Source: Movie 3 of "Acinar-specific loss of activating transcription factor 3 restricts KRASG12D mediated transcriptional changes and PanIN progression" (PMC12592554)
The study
The authors ask whether ATF3, a stress-response factor expressed after injury, has a role within mouse pancreatic epithelial cells when these carry the oncogene KRAS G12D. They compare cells and tissue from mice with and without ATF3.

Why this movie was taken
It is one of three movies of cultured acinar cells, the others being wild type and KRAS G12D without ATF3 (APK). Here the cells come from Ptf1a-creERT/+ KRAS G12D/+ mice, which have ATF3. Acini were isolated 22 days after the start of tamoxifen, which switches on KRAS G12D, and plated at 50,000 cells per well on a 1:1 mix of rat tail collagen and medium. Single panel, greyscale transmitted light (the paper's matching stills are called phase contrast), no fluorescent marker. The printed clock runs from 0 to 3 d 12 h, with frames probably 6 h apart. Field 10.28 x 8.19 mm; scale bar 2.40 mm.

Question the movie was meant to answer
How do the form and arrangement of these acinar cells, and the collagen around them, behave over several days in culture?

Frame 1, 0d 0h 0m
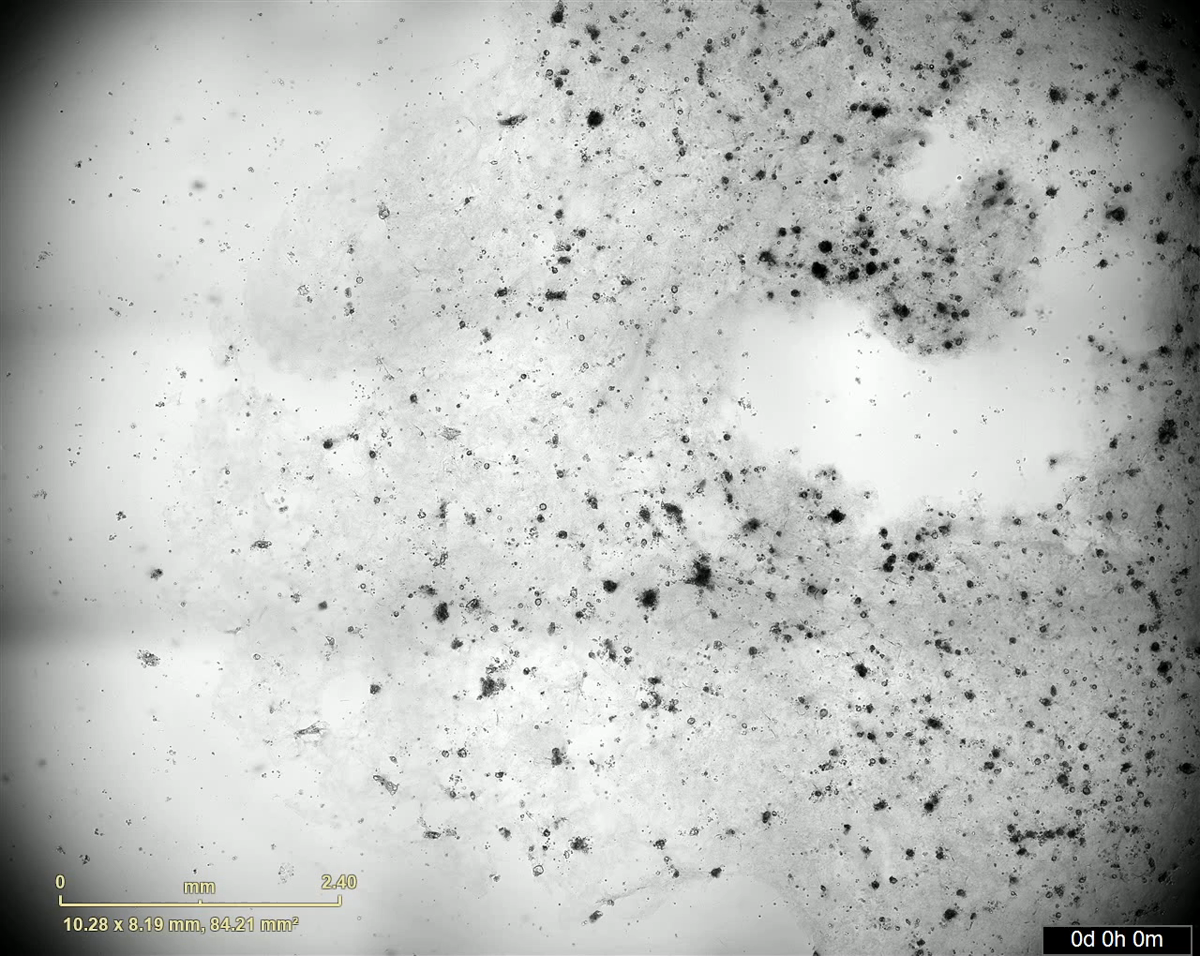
These are acini, the enzyme-secreting units of the pancreas, taken out of the gland and placed on fibrillar collagen. In tissue, pyramidal acinar cells crowd around a small lumen, held by cell junctions and a basement membrane. Once isolated and exposed to collagen I, acinar cells are known to lose their secretory program and become duct-like (acinar-to-ductal metaplasia, ADM), often forming cysts around a lumen. KRAS G12D promotes and stabilises this switch, and ATF3, induced by injury stress, can help repress acinar genes. These cells have both, so the movie asks what they become and whether they pull on their matrix, against wild-type and APK cultures.

At clock zero the epithelium is dispersed: single cells and small, compact, dark clusters, mostly tens of micrometres across with a few reaching 100–200 µm, dense because cells are stacked and probably granule-rich. Some small bodies look ring-like, but at this magnification that does not establish a lumen. The collagen is a textured, uneven sheet with a clear gap about 3 mm wide; most clusters lie on the sheet and few in the gap. Fibres show no obvious alignment between clusters. The gap could reflect uneven gelling or early retraction; one frame cannot tell.

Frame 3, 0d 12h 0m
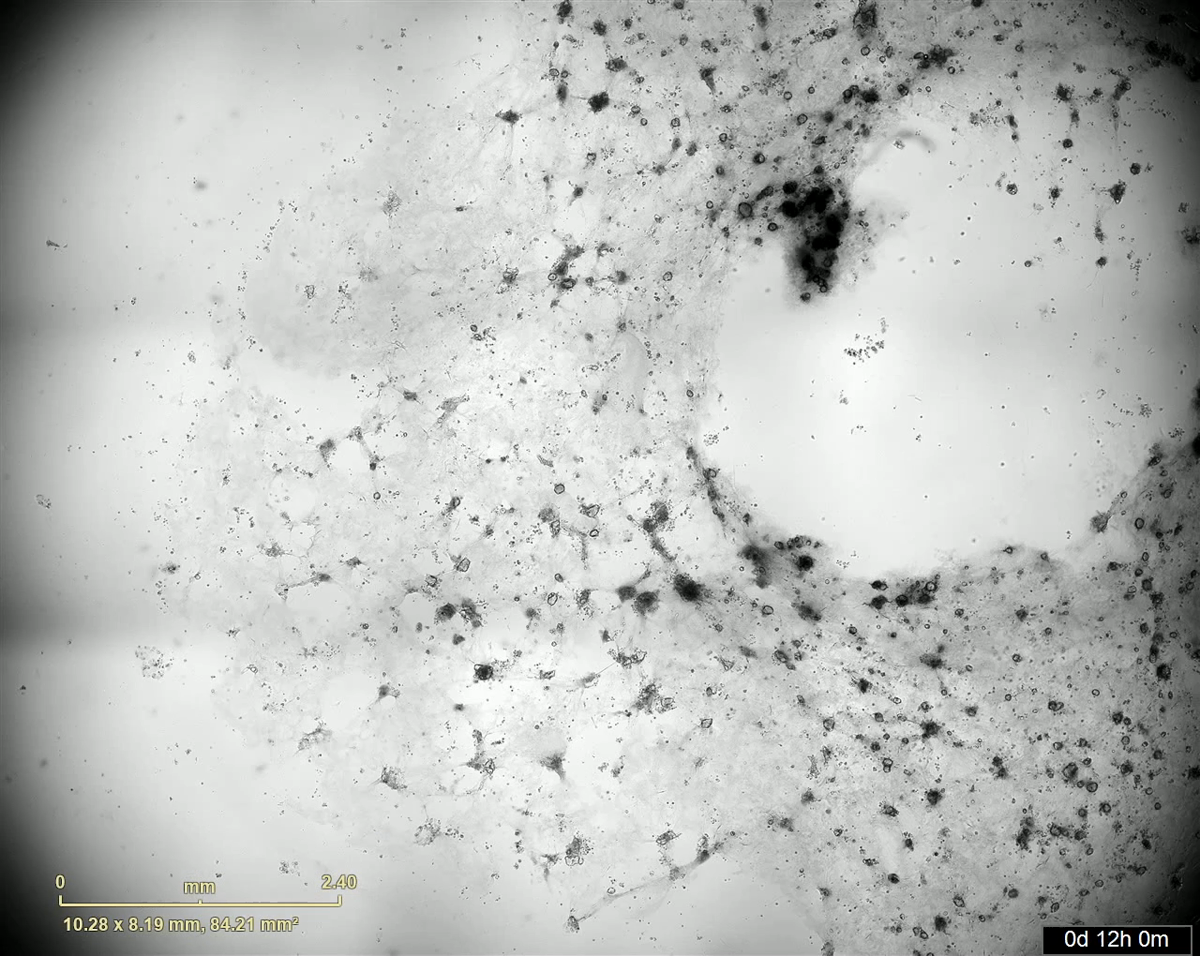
The cells are now pulling their collagen in, and the matrix is tearing open and condensing around them. The tongue of gel that jutted into the gap, over 2 mm wide at the start, draws back with its clusters in the first 6 h and then collapses into a dense mass about 0.6 mm wide. The gap grows to roughly 4 mm, and its lower rim becomes smoother and crowded with cells, as expected of an edge under tension. Neighbouring clusters travelling together with the gel suggests that matrix transport, more than individual crawling, gathers them. Actomyosin pulling through collagen-binding integrins is the likely motor; co-isolated fibroblasts, local collagen digestion or partial detachment could contribute.

Meanwhile ring-like bodies grow. Five that can be followed below the gap each widen by about a third to a half in 12 h, for example from roughly 50 to 70 µm, around centres that mostly look paler than the rim. Circular duct-like structures are the usual sign of ADM in such cultures (PMC7564199), and filling of a lumen would explain the growth, but flattening or added cells could too, so neither lumens nor duct identity is proven. Strands now join some clusters, probably collagen aligned by traction, cell extensions, or both.

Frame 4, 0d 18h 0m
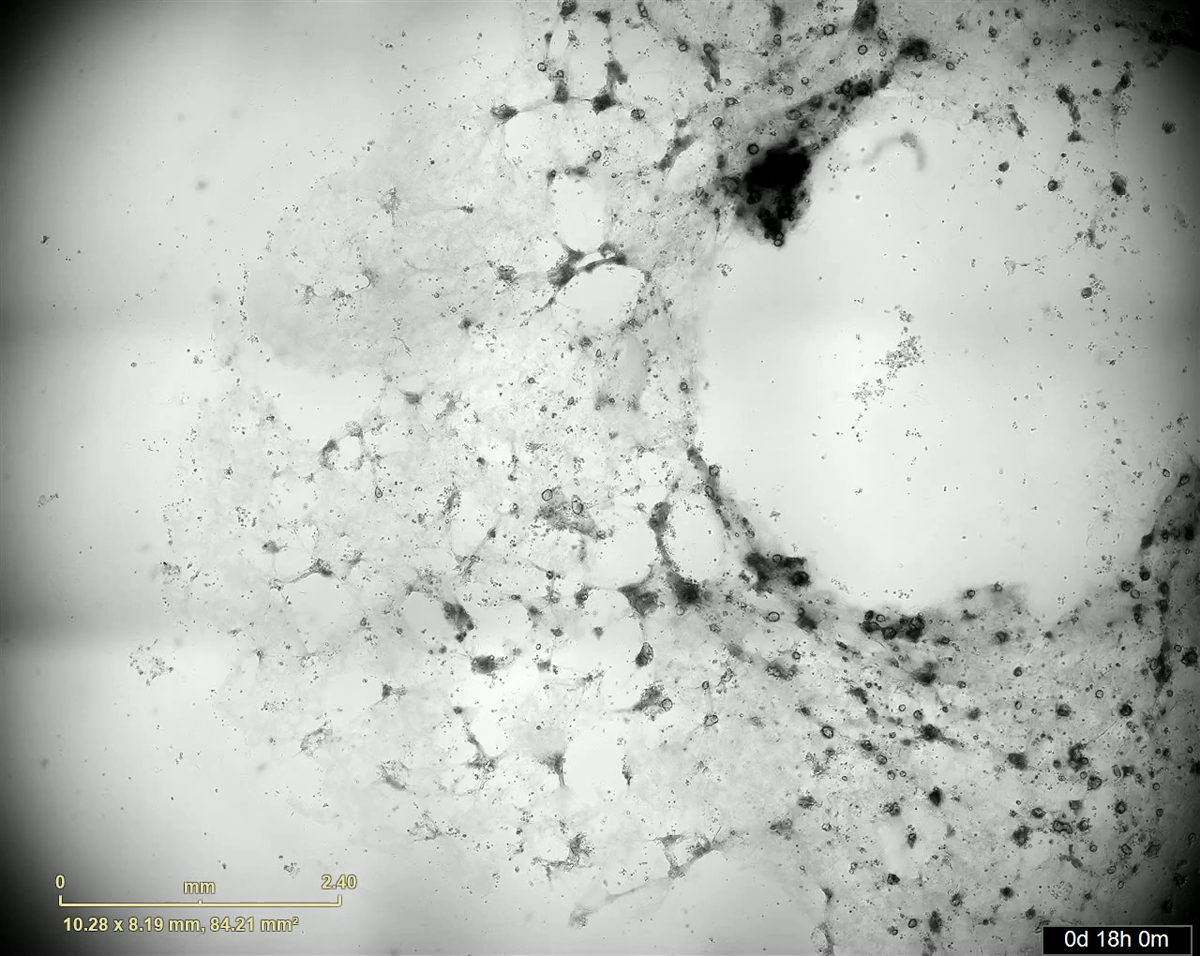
The cells' traction is now breaking the collagen in many places. In the thinner sheet beside the main gap, rounded openings about 0.4–0.7 mm across appear in 6 h, bordered by strands with dense clusters at their junctions. Local pulling between neighbouring clusters probably gathers fibres into these strands until the unsupported gel between them gives way; collagen digestion could weaken it too.

At the main gap, the collapsed tongue withdraws another 0.5 mm or so and packs into an almost opaque mass. A cable over 1 mm long, studded with cells, now joins it to a cluster along the rim, and the opposite rim recedes about 0.3 mm. Below that rim, clusters and matrix fall into oblique streaks, suggesting tension transmitted through the gel. Ring-like bodies persist there, so the cyst-like form survives the contraction.

The patch of tiny round bodies in the gap roughly doubles, too fast for ordinary epithelial division; loose cells or debris gathering, or microbial growth, are possible.

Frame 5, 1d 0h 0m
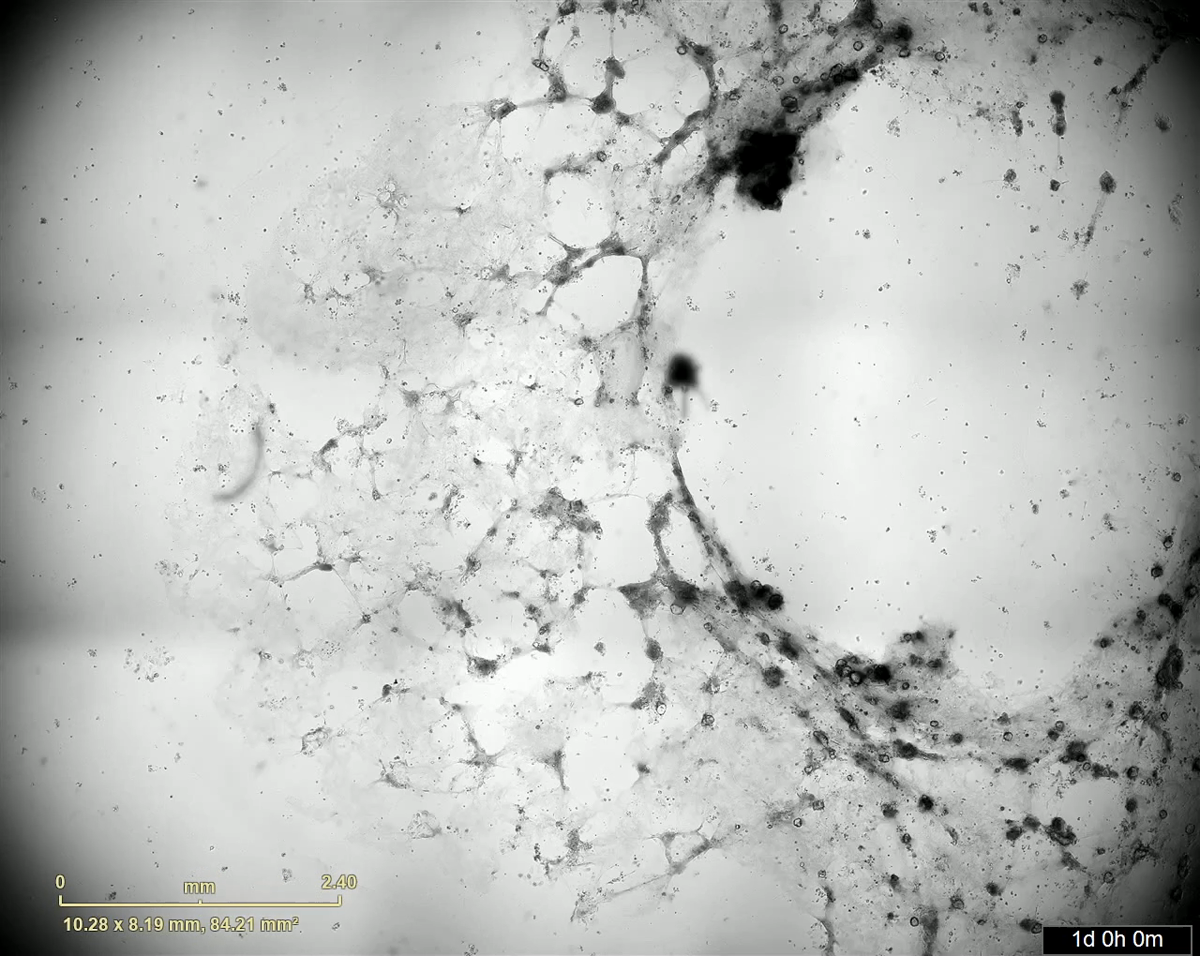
The cell-collagen sheet is reorganising into a net of tensed cables, with cells packed along them and at their junctions. In the thin sheet, openings enlarge, and near the upper mass one reaches over 1 mm across, ringed by thickened, cluster-bearing strands. Probably, as intervening gel fails, its load shifts to the remaining strands, which align and draw in more matrix and cells.

The main gap's lower rim recedes about 0.4 mm beside its clusters and nearly 0.8 mm farther along, and scattered clusters below it are drawn into long, nearly parallel cables, supporting tension carried over millimetres. Ring-like bodies once spaced along the rim now press together, still separately outlined: transport is assembling larger aggregates, without evidence of fusion. The opaque mass withdraws another 0.3 mm or so.

A dense, out-of-focus body with thin tails appears at the gap's edge, probably a clump pulled or floating off the gel plane. The patch of tiny bodies has dispersed, favouring loose cells or debris over a growing microbial colony.

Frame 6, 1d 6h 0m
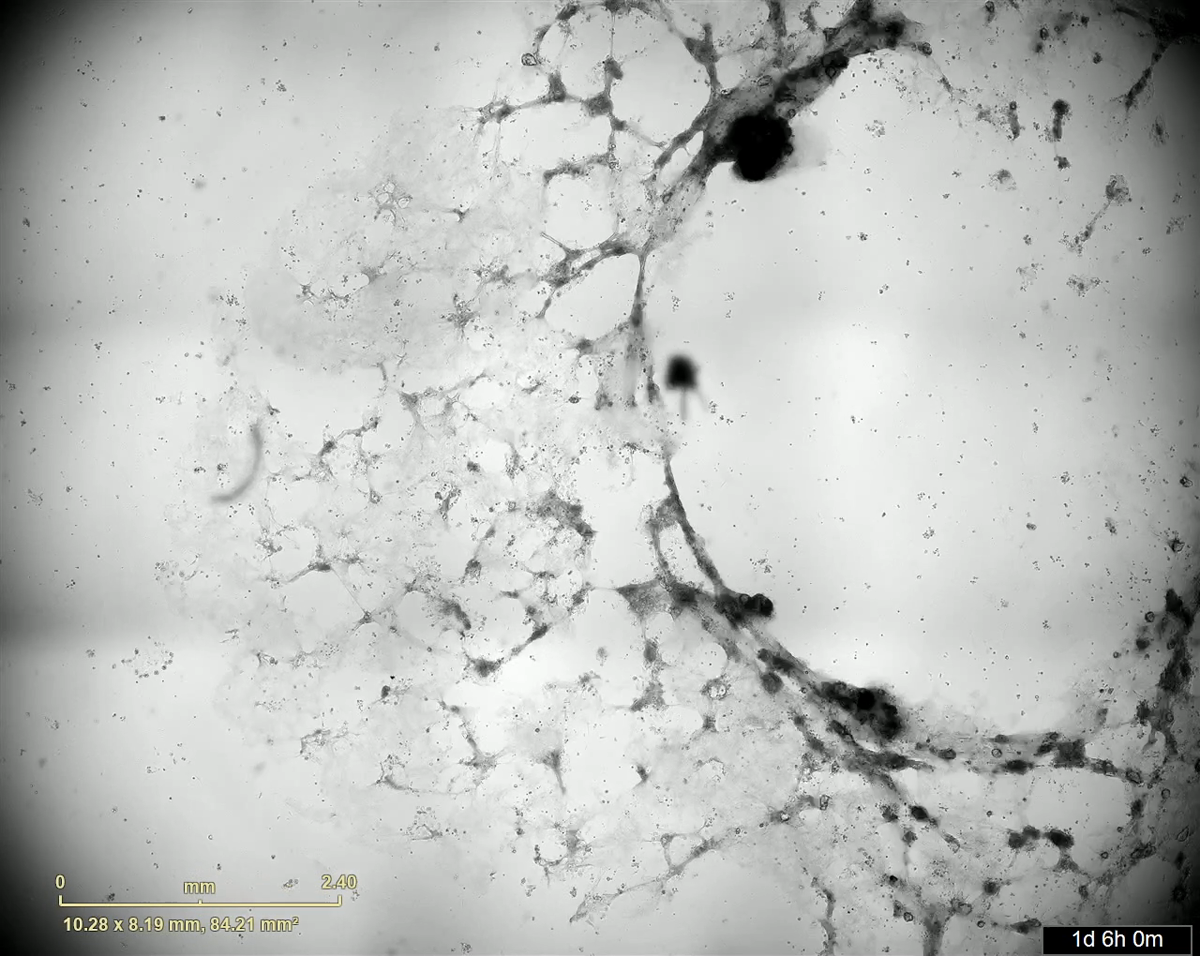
The cells have drawn most of the loose gel at the gap's edge into a thick, tensed border, so contraction is now compacting as much as tearing. The last flap of matrix on the lower rim folds back about 0.5 mm, and its clusters pack with the neighbouring ring-like bodies into one dense mass about 0.7 mm long. Most individual outlines there are lost, though overlap and condensed collagen could hide intact cysts.

A clearer case lies in the net near the upper mass, where two touching ring-like bodies come to share one larger outline a little over 0.1 mm across, with a faint partition inside. Fusion of two cysts is the likely reading, although one lying over the other would look similar.

Farther along the lower rim, scattered clusters line up in a taut band, while the opening beneath it widens from about 0.7 to 1 mm. Gel is probably being gathered into the band from both sides. The upper opaque mass rounds up and withdraws about 0.2 mm, and its cable becomes denser.

The thin sheet far from the gap barely changes, perhaps because fewer cells pull there or the gel adheres better. The out-of-focus body stays put, so it is probably tethered or settled rather than drifting freely.

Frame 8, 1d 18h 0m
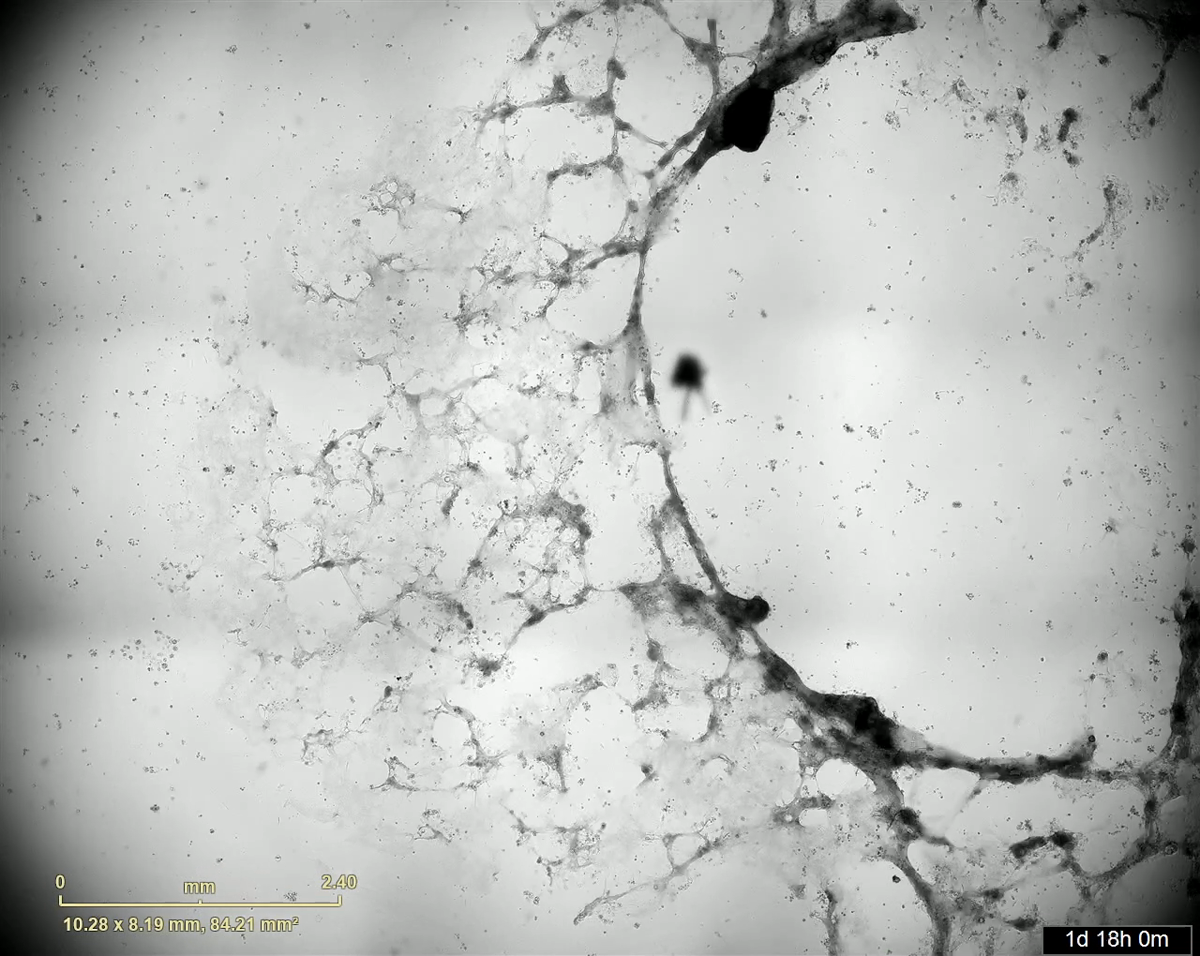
The cells are now packing their gathered collagen into a few thick cables, while the gap's overall outline changes little. Along the lower rim, parallel strands and the lumpy aggregate are drawn into one dense, smooth-sided band, mostly in the first 6 h, and tightening continues afterward. Most cluster outlines vanish there, so cyst-like bodies may be compressed, merged or hidden by matrix and overlap. Hiding cannot explain the net near the upper mass: on a slender strand, the large ringed body spreads into a flat patch in 6 h and then loses its outline, probably collapsing or opening onto the matrix. A pair of rings stays outlined in the upper cable, so the loss is not universal.

The upper mass withdraws about 0.2–0.3 mm and changes from a bumpy ball to a smooth bulge on its cable. Continued traction probably drives this, perhaps with cell–cell adhesion spreading the aggregates into a continuous tissue.

Below the lower rim, intervening gel disappears and clusters join branching cables; the opening beneath the band widens to about 1.4 mm and smaller ones beside it to about 0.5 mm. The slender strand linking the two rims barely shifts, suggesting balanced tension between anchored ends. The thinner sheet changes modestly, with some small openings becoming clearer around nearly stationary junctions, so traction there is weaker but not absent.

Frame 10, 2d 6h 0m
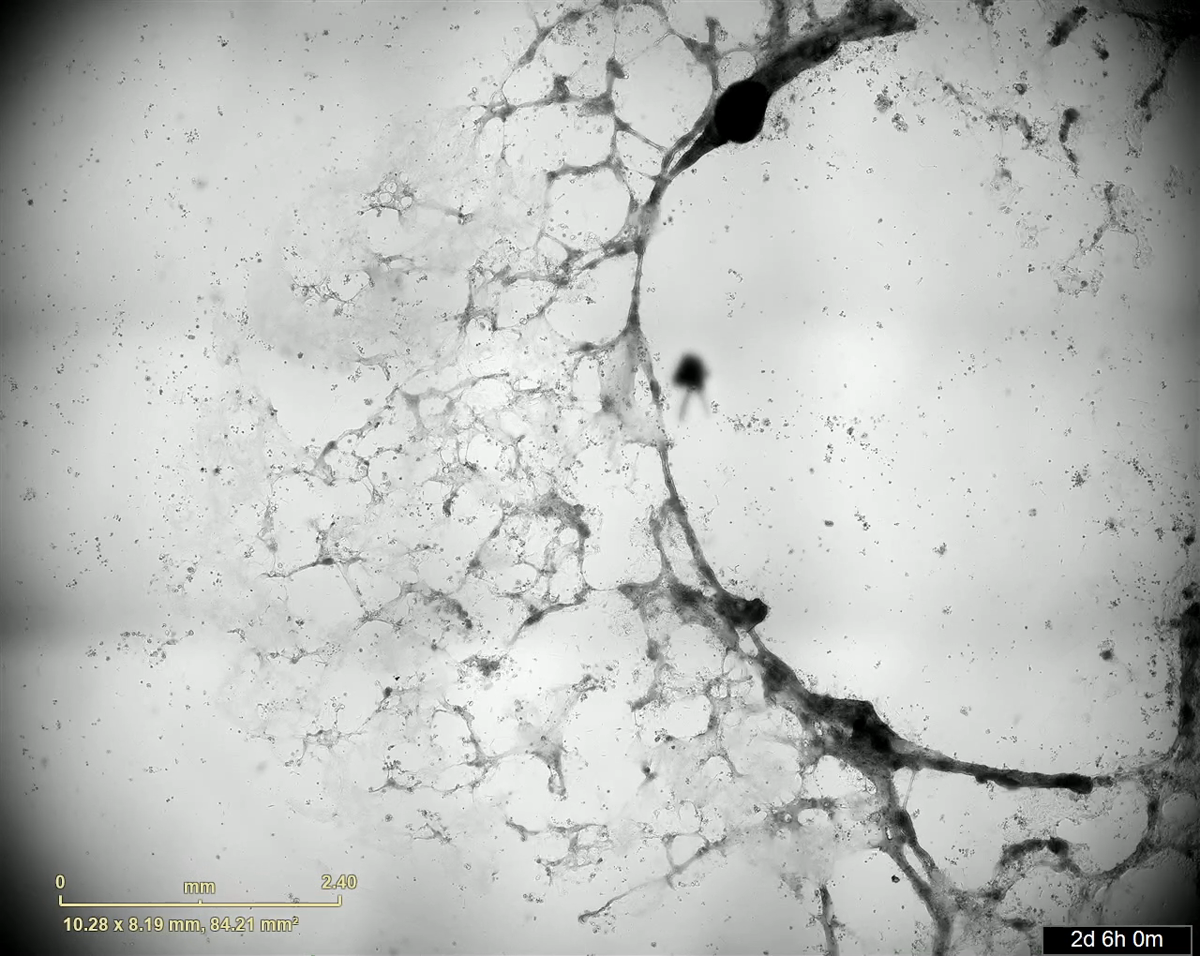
The cells' contraction has largely settled into holding and smoothing the cables, since the gap's outline and the strand linking its rims barely move in 12 h. On the upper cable, the opaque mass rounds into a smooth oval about 0.5 mm across, probably as cortical tension and cell–cell adhesion minimise its surface. A hollow cyst would also look smooth, but the mass is too opaque to show a lumen.

Local remodelling continues. Mostly in the first 6 h, the lower band pulls in its upturned end and becomes a straight, blunt rod. A web of gel bracing it against the neighbouring branch shrinks to a fine strand, so two openings merge into one about 2 mm wide, consistent with tension redistributing after a support fails. In the thin sheet, more gel between clusters clears, sharpening the net with little movement of its junctions; weak traction, collagen digestion or both could do this.

A new process starts at the cords. A thin textured layer, about 0.5 mm across by 2 d 0 h, spreads beneath the blunt rod toward the nearby cluster, and speckled fringes grow along the upper cable and around the dense cords farthest along the lower rim. Cells spreading outward are the likely source, with shed cells, debris and residual gel possibly mixed in.

